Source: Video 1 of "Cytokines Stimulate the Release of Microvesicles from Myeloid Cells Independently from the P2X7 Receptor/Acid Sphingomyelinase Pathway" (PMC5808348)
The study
The authors ask what controls the release of microvesicles (membrane particles of a few hundred nanometres) from myeloid cells such as microglia and monocytes, testing extracellular ATP, its receptor P2X7, and cytokines.

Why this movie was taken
It is part of checking whether the CHME-5 line, described in the paper as human embryonic microglia, is a suitable model. Living cells, sparsely grown on glass coverslips, were transfected with farnesyl-GFP (green), a membrane-bound GFP that labels the plasma membrane. They were filmed by fluorescence microscopy and the frames were deconvolved and assembled. The caption gives 1 mM ATP, 7 min. The methods say ATP was added after a few minutes of recording; it is unsure whether the file includes any time before ATP. Single panel; no untreated control is shown. No clock is printed and the frame interval is not stated. About half of the frames are repeats. The scale bar is labelled 15, presumably µm.

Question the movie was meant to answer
How do the shape and behaviour of the plasma membrane of these cells look over time in the presence of ATP?

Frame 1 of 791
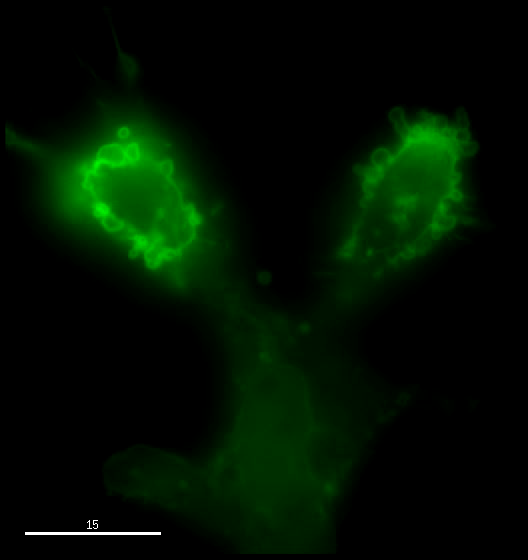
These microglia-like cells carry farnesyl-GFP, whose lipid anchor holds it in the inner leaflet of the plasma membrane, so a fold or protrusion shows up as a bright outline. Normally, linker proteins tie this membrane to a contractile actomyosin cortex. Where the tie or the cortex fails, internal pressure inflates a bleb, and a rebuilt cortex can then pull it back in. The experiment probes what 1 mM ATP does to this surface. Such a high dose can open P2X7, a low-affinity cation channel that lets calcium in and potassium out. In mouse microglia its activation leads to blebbing and microvesicle shedding, but primary human microglia did not bleb when it was activated (PMC6247771). Some CHME-5 stocks are also reported to be cross-contaminated with rat glioblastoma cells (PMC6131758), so the shape of these cells alone does not establish what they are.

Two cells are already heavily blebbed. Hollow, membrane-bounded bulges about 1–3 µm across crowd the edges of their compact bodies, while thin processes still extend from the left one, so it has not fully detached. The dimmer, broader cell below has a smoother outline, but it probably expresses less marker or lies out of focus. Two small round bodies sit apart from the cell edges: a ring about 1.2–1.5 µm across beside the left cell, and a dimmer sphere of about 1.6 µm in the gap between the blebbing cells. Each could be a released vesicle or a bleb joined out of plane, and both are larger than microvesicles. Whether ATP is already present is unknown, so this blebbing cannot yet be attributed to it.

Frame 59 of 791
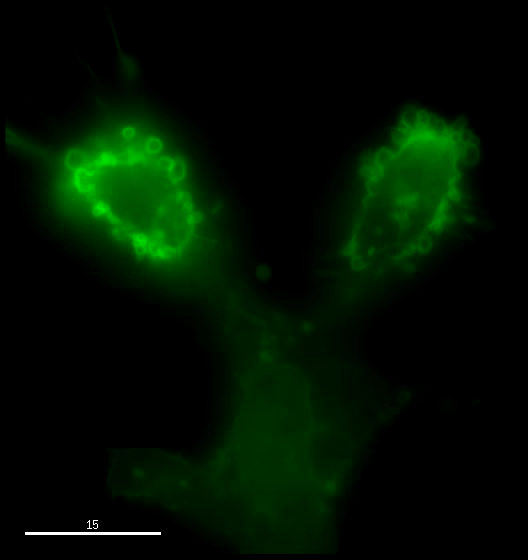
The two blebbing cells are actively cycling their surface, inflating some blebs while others shrink. On the left cell, a bleb on the side facing the thick process swells to about 3 µm, then becomes smaller as a new one rises beside it. The large blebs at the top of this cell and one on its lower flank shrink, while new rings form along its upper right shoulder. The right cell also remodels its crown of blebs and gains one near its base.

This turnover fits local loss of membrane–cortex attachment, with cytoplasm pushed into the bulge, followed by cortex reassembly and myosin-driven retraction; actin is not labelled, and some blebs may simply leave the focal plane. If the file spans 7 min evenly, about half a minute has passed, consistent with bleb cycles in other cells.

The small isolated ring stays close to its cell, so it is probably tethered or attached out of plane. No shedding is evident, and the processes persist.

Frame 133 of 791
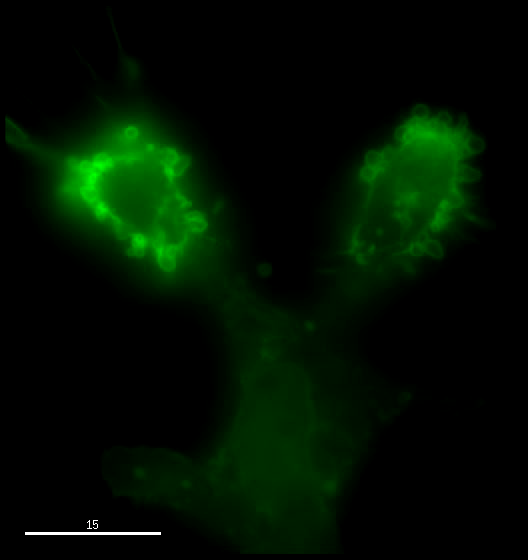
The left cell now shows an almost complete bleb cycle, with quick inflation followed by slower retraction. On its flank facing the right cell, a small bump swells into a bulge about 2.5 µm long, holds its size, then shortens while its membrane becomes brighter and more crumpled. If the file spans 7 min evenly, inflation takes roughly 10–15 s, and retraction is still incomplete some 25 s later. This asymmetry suggests fast, pressure-driven filling, then a wait while actin and myosin probably rebuild a cortex that hauls the membrane back and folds it.

Sites are not synchronized. A round bleb near the top dwindles to a dot, the bulge by the thick process shrinks, and a new one appears at the cell's lower tip. The thick process changes too: from its outer visible end it opens from a narrow streak into a hollow tube about 2 µm wide, so cytoplasm may be entering it, although a tilt into focus could also sharpen its walls. The right cell also enlarges blebs along its outer flank and base. The isolated ring barely changes, unlike its cycling neighbours, so it may be a stalled bleb or tethered vesicle.

Pulled-back blebs, rather than clear release, dominate so far, and ATP's role remains unresolved.

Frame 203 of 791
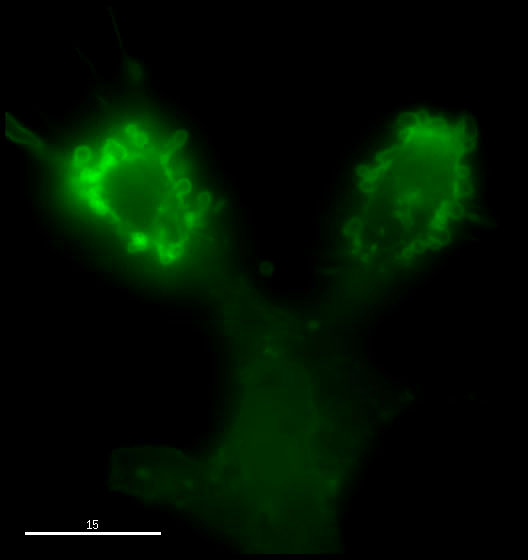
The left cell keeps reusing its blebbing sites, suggesting that a retracted patch of surface can soon fail again. On its upper right shoulder, a bleb collapses to a bright knot and a longer, finger-like one then pushes out from about the same place. On the flank facing the right cell, the bulge followed earlier finishes retracting into a compact knot while a narrow bleb emerges beside it. The freshly rebuilt cortex may be weak, or contraction there may rupture it or peel off the membrane again.

Bleb lifetimes vary. The lower-tip bleb peaks early and crumples back within roughly 30 s (assuming 7 min spread evenly), whereas a ring near the thick process grows and stays open, so its cortex may be slower to recover or contract. The thick process stays open as a hollow tube whose rounded inner end advances toward the cell body, so its contents or membrane may be moving inward.

The isolated ring is not carried along when a dim bleb inflates right against it and fades, so something probably holds it in place. The right cell pulls in several outer-flank blebs and raises one on its lower inner side. The broad cell stays largely unblebbed, so the response is uneven. No bleb visibly pinches off.

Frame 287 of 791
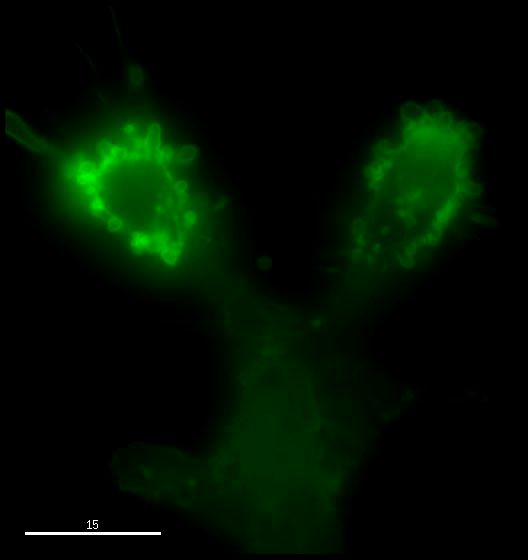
The left cell's bleb cycle continues, so its cortex is still able to pull membrane back, although its surface remodels somewhat less than in the first half minute. At its top, a bleb inflates to a ring about 2 µm wide in under 10 s (if 7 min is spread evenly), holds briefly, then shrinks as a finger-like bleb rises beside it. Cytoplasm may be pushed from the contracting bleb into a nearby weak patch, although independent detachments would look similar. The top bleb presses against the small isolated ring without carrying it off, again as if the ring were held. The shoulder finger shortens and a wider bleb then swells from the same area, and the lower tip also refills and crumples, supporting site reuse. The long-lived ring near the thick process shrinks and blurs away, so it is either drawn in late or slips out of focus.

The right cell enlarges rounded blebs at its top while those on its inner flank compact into bright folds, so activity shifts around its edge.

The broad cell's side lobe changes from a squared end to a rounded, then slightly scalloped one, suggesting mild edge remodelling without large blebs. The dim sphere in the gap has crept almost 2 µm outward from the broad cell's margin since the start, so it is not fixed to the glass or the nearby surface; its own release was not seen. No bleb is seen to detach.

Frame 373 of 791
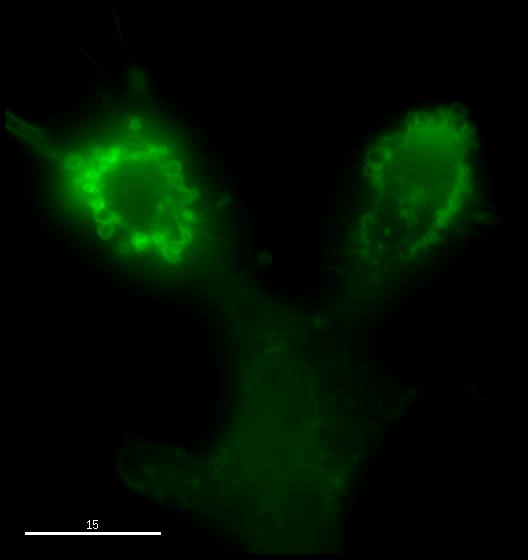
A broad swelling now travels along the left cell's thick process toward the body. It is about 2.4 µm wide and covers roughly 4 µm in some 50 s (if 7 min is spread evenly). Such steady inward travel suggests cytoplasm or membrane being drawn toward the body, and is hard to explain by a focus shift alone.

The cell also keeps cycling blebs, and the sites of activity move around its edge. At the top, the finger and its neighbouring shoulder bleb are drawn in, leaving a nearly smooth bright rim, which fits a cortex that has regained its grip on the membrane. On the flank facing the right cell, a pointed bleb inflates within about 7 s, holds for some 25 s, then shrinks. Its angular tip suggests uneven filling or a membrane still pinned in places. On the opposite lower flank, one bleb swells outward and another rises beside it, possibly because the first opening weakened the adjacent attachment.

The right cell briefly raises a broad dome on its inner shoulder, then replaces it with smaller rings, while its large top blebs shrink.

The small isolated ring stays put as the top rim withdraws, widening the gap to about 2 µm. This weakens the idea of direct attachment in this plane, but a thin tether would fit its lack of drift. No pinch-off is visible.

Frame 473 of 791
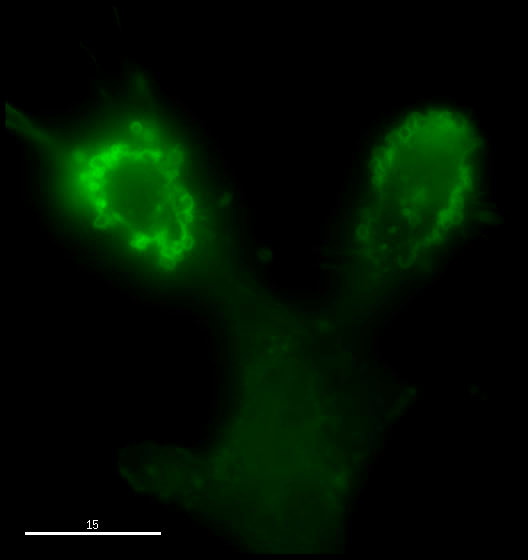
The left cell still breaks and repairs its membrane–cortex link patch by patch, but its surface now remodels about 30% less than in the first half minute, so the blebbing is easing rather than stopping. On its lower outer flank, the two neighbouring blebs shrink into a knot within about 25–30 s (if 7 min is spread evenly), and another bleb then opens from the same patch, again favouring early re-failure of rebuilt cortex. The shoulder ring shrinks, then a broader, dimmer bulge about 2–3 µm across fills nearby and persists for some 20 s. The smooth top rim also lifts a new bleb at its end near the thick process and partly pulls it back, so its recovered grip was temporary.

The cell's processes change with it. The thick one narrows next to the body now that the swelling has passed. The outer strand of the thin process above the body fades, and its bead-like swelling has crept nearly 2 µm toward the body since the start, which fits a process being reeled in, though loss of focus could hide the strand.

The right cell draws in its large top blebs, leaving a more even apex, while rings appear low on its inner flank and at its base.

Late on, a hazy bulge appears beside the isolated ring, probably a bleb above or below focus. Cell surface may therefore lie close to the ring out of plane, keeping hidden attachment possible. No pinch-off is visible.

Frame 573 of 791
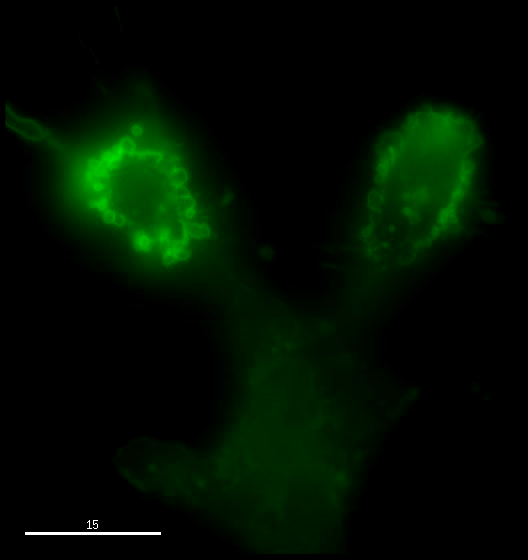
The left cell's thick process swells a second time, after already opening and passing an earlier swelling inward. From a narrower tube it opens into a hollow, spindle-shaped swelling about 2.4 µm wide, which then slides toward the body at roughly 4 µm per minute (if 7 min is spread evenly). Repeated swellings that travel the same way suggest pulses of cytoplasm or membrane moving into the body, possibly as the process retracts. The bead on the thin process above the body also merges into the cell margin and its outer strand can no longer be followed, which fits withdrawal or loss of focus.

Around the body, bleb cycling continues. The lower-tip bleb fills broadly, narrows to a finger and crumples back over about 45 s, while another finger extends nearby toward the right cell, then begins to shorten. Beside the thick process, one bleb collapses as its neighbour rises, again suggesting shifting weak spots.

The right cell pulls in its low inner-flank ring and raises broader blebs higher on that flank, while the loop at its base widens and stays open. The hazy bulge beside the isolated ring fades while the ring stays, so that bulge did not carry it. No pinch-off is visible.

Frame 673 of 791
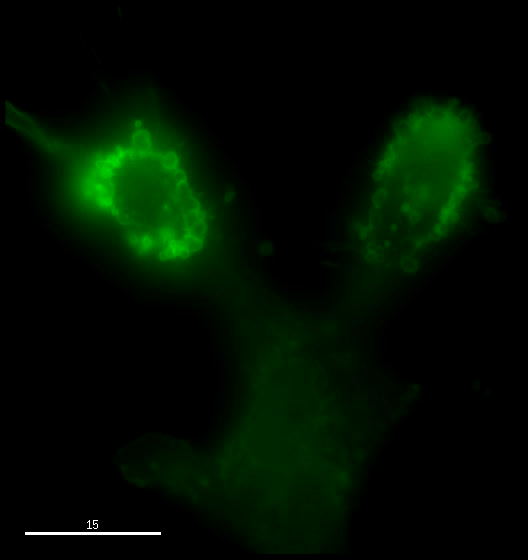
The left cell's top rim fails again, this time directly beneath the isolated ring. A bleb about 2 µm wide inflates there in about 6 s (if 7 min is spread evenly), reaches the ring, then begins to shrink and round up. The ring changes first: over some 13 s before the bleb rises it stretches away from the cell and narrows from about 1.2 to 0.8 µm. It then sits, small and round, on the bleb's tip, about 0.6 µm farther out than before. Because the narrowing precedes contact, the bleb did not squeeze it. A pull through an unseen tether, loss of membrane or fluid, or a turn in focus could each explain it, and the bleb may simply have grown up to it.

The swelling on the thick process reaches the neck next to the body and flattens out, leaving a more even hollow tube, as expected if its contents have moved inward.

Elsewhere, the finger facing the right cell shortens and blends into a fuller flank, a bleb on the lower outer flank opens and collapses, and a shoulder bleb rises quickly. The right cell pulls in its broad inner-flank bleb, roughens its apex with small blebs and inflates one at its base. No pinch-off is visible.

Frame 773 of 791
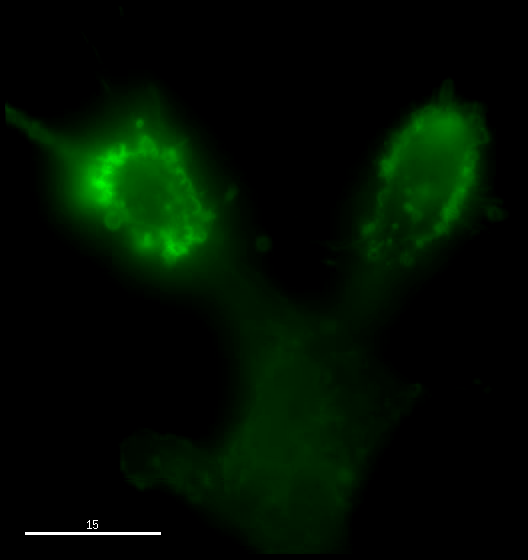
The left cell still runs full bleb cycles near the end of the file, so its cortex keeps both weak spots and the power to retract, but the activity has eased. Its surface and the right cell's remodel roughly 20–30% less than in the first half minute, while the broad cell shows no such fall, so bleaching or field-wide blur is an unlikely cause. Fewer failures, faster recovery or less available pressure could each be responsible.

The shoulder bleb reaches about 2.5 µm within roughly 10 s (if 7 min is spread evenly), holds briefly, then contracts over some 35 s into a crumpled knot, again matching quick filling and slower actomyosin recovery. A fresh bleb about 2 µm wide then inflates on the outer flank below the thick process in under 10 s.

The top bleb draws back from the isolated ring, which stays in place across a gap of about 1 µm and keeps its smaller size. A remnant fixed to that bleb should have followed it, so a vesicle held by an unseen tether fits better. The thick process narrows, starting from its outer visible end and progressing toward the body, the same direction its swellings travelled.

The right cell shrinks its basal bleb while its apex extends a finger-like one. No pinch-off is visible, and because blebbing was present from the first frame with no visible onset, the movie alone cannot assign it to ATP.

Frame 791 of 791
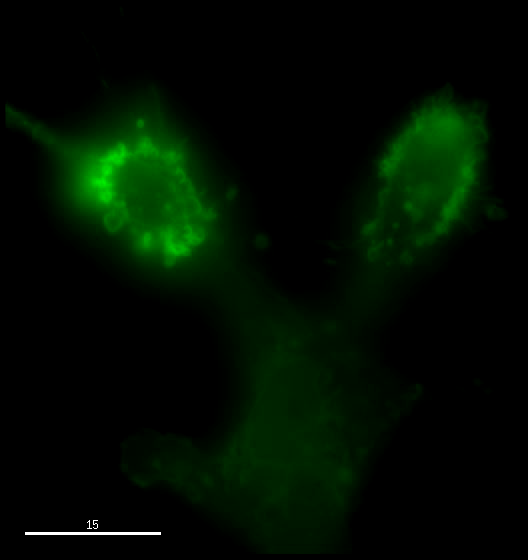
The left cell's newest bleb, on the outer flank below the thick process, has moved from filling to its pause. It stays about 2 µm wide for roughly 10 s (if 7 min is spread evenly), while its outline turns from round to slightly angular and its rim becomes clearer. A cortex beginning to form under the membrane, or the first slack membrane folding, could do this, although a small focus shift would also sharpen the rim. Retraction has not clearly begun, so this cycle is cut off by the end of the file.

The right cell partly draws in its apical finger, leaving a shorter, ragged tip, while a small cluster of dim blebs stays raised on the outer side of its apex. The isolated ring keeps its place and its gap from the top rim, still fitting a tethered vesicle. The dim sphere in the gap between the cells ends about 4 µm from where it started, having moved steadily outward from the broad cell's margin; it was separate from the first frame, so its origin is unknown.

The file ends with both cells still blebbing and still attached by processes or broad contacts, and no microvesicle seen leaving. Sustained, reversible blebbing is what it shows; without a visible onset or an untreated control, ATP's contribution remains open.

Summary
Farnesyl-GFP shows two microglia-like cells repeatedly losing and regaining hold of their plasma membrane. Times assume that the file spans 7 min evenly. Both cells are already covered in blebs at frame 1. Individual blebs, mostly 1–3 µm across, fill within about 5–12 s, pause, then shrink into bright, crumpled knots over tens of seconds. This asymmetry fits pressure-driven filling after the membrane–cortex link fails, followed by cortex rebuilding and myosin-driven retraction, although neither actin nor myosin is labelled. Retraction in other cells is described as taking 1–2 min (PMC4632591), so these cycles are on the fast side or the assumed time scale is short.

Failure sites are unsynchronized and often reused. The left cell's top rim is nearly smooth by about 3.3 min (frame 373), lifts a bleb at one end within the next minute, and fails beneath the isolated ring at about 5.6 min. Its thick process opens into a hollow tube by about 1.2 min; two swellings then travel along it toward the body at about 4–5 µm per minute, around 2.5–3.4 and 4.5–5.5 min, before it narrows. A bead on a thinner process is also drawn in. The right cell cycles too, and its apex carries smaller blebs late. Blebbing eases without stopping: both bright cells remodel roughly 20–30% less near the end than at the start. The broad, dim cell only remodels its side lobe. At 7 min both blebbing cells remain attached by processes or broad contacts, and no release of a vesicle has been seen.

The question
In the stated presence of ATP, two of these cells keep a highly dynamic, blebbed membrane, while the broad cell stays largely smooth. The movie answers the descriptive question clearly for the two bright cells. Rapid filling and slower retraction show best at frames 59–133 and 673–773, and site reuse at 133–287 and 373–473. Frames 1 and 791 show that blebbing spans the whole file.

It answers only partly what ATP does. Blebbing has no visible onset, ATP addition is not marked, and there is no untreated control. Transfection, imaging light or prior stress could contribute. Primary human microglia did not bleb on P2X7 activation in another study (PMC6247771), so the response cannot be assumed. No pinch-off is visible, and particles of a few hundred nanometres could escape detection, so microvesicle shedding is neither shown nor excluded. Some CHME-5 stocks are reported to be cross-contaminated with rat glioblastoma cells (PMC6131758); the movie cannot tell whether this one was.

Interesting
1. Two round bodies lie apart from the cell edges throughout. The ring beside the left cell narrows from about 1.2 to 0.8 µm within some 13 s, just before a bleb rises beneath it, and otherwise stays near its place. It may be a vesicle held by a thin tether; I am moderately confident that it is held, less so about true shrinkage, because focus may shift. The dim, 1.6 µm sphere in the gap instead moves about 4 µm outward. Fast three-dimensional imaging and cutting a suspected tether by laser would test this.

2. Swellings travel inward along the thick process. I am confident of the direction, but not of the cause: retraction, cytoplasmic pulses and membrane flow all fit. Imaging actin and a soluble marker along the whole process would separate them.

3. Knots reopen or gain neighbouring blebs, suggesting that newly rebuilt cortex is weak, while blebbing as a whole eases. I am fairly confident of both, but not of their causes. Imaging actin, ezrin and myosin together, then inhibiting myosin or Rho kinase, would separate weak attachment from excess contraction. Why the broad cell scarcely blebs is also open; volumetric imaging before and after ATP, with a P2X7 blocker and single-cell receptor staining, would test whether receptor level matters.

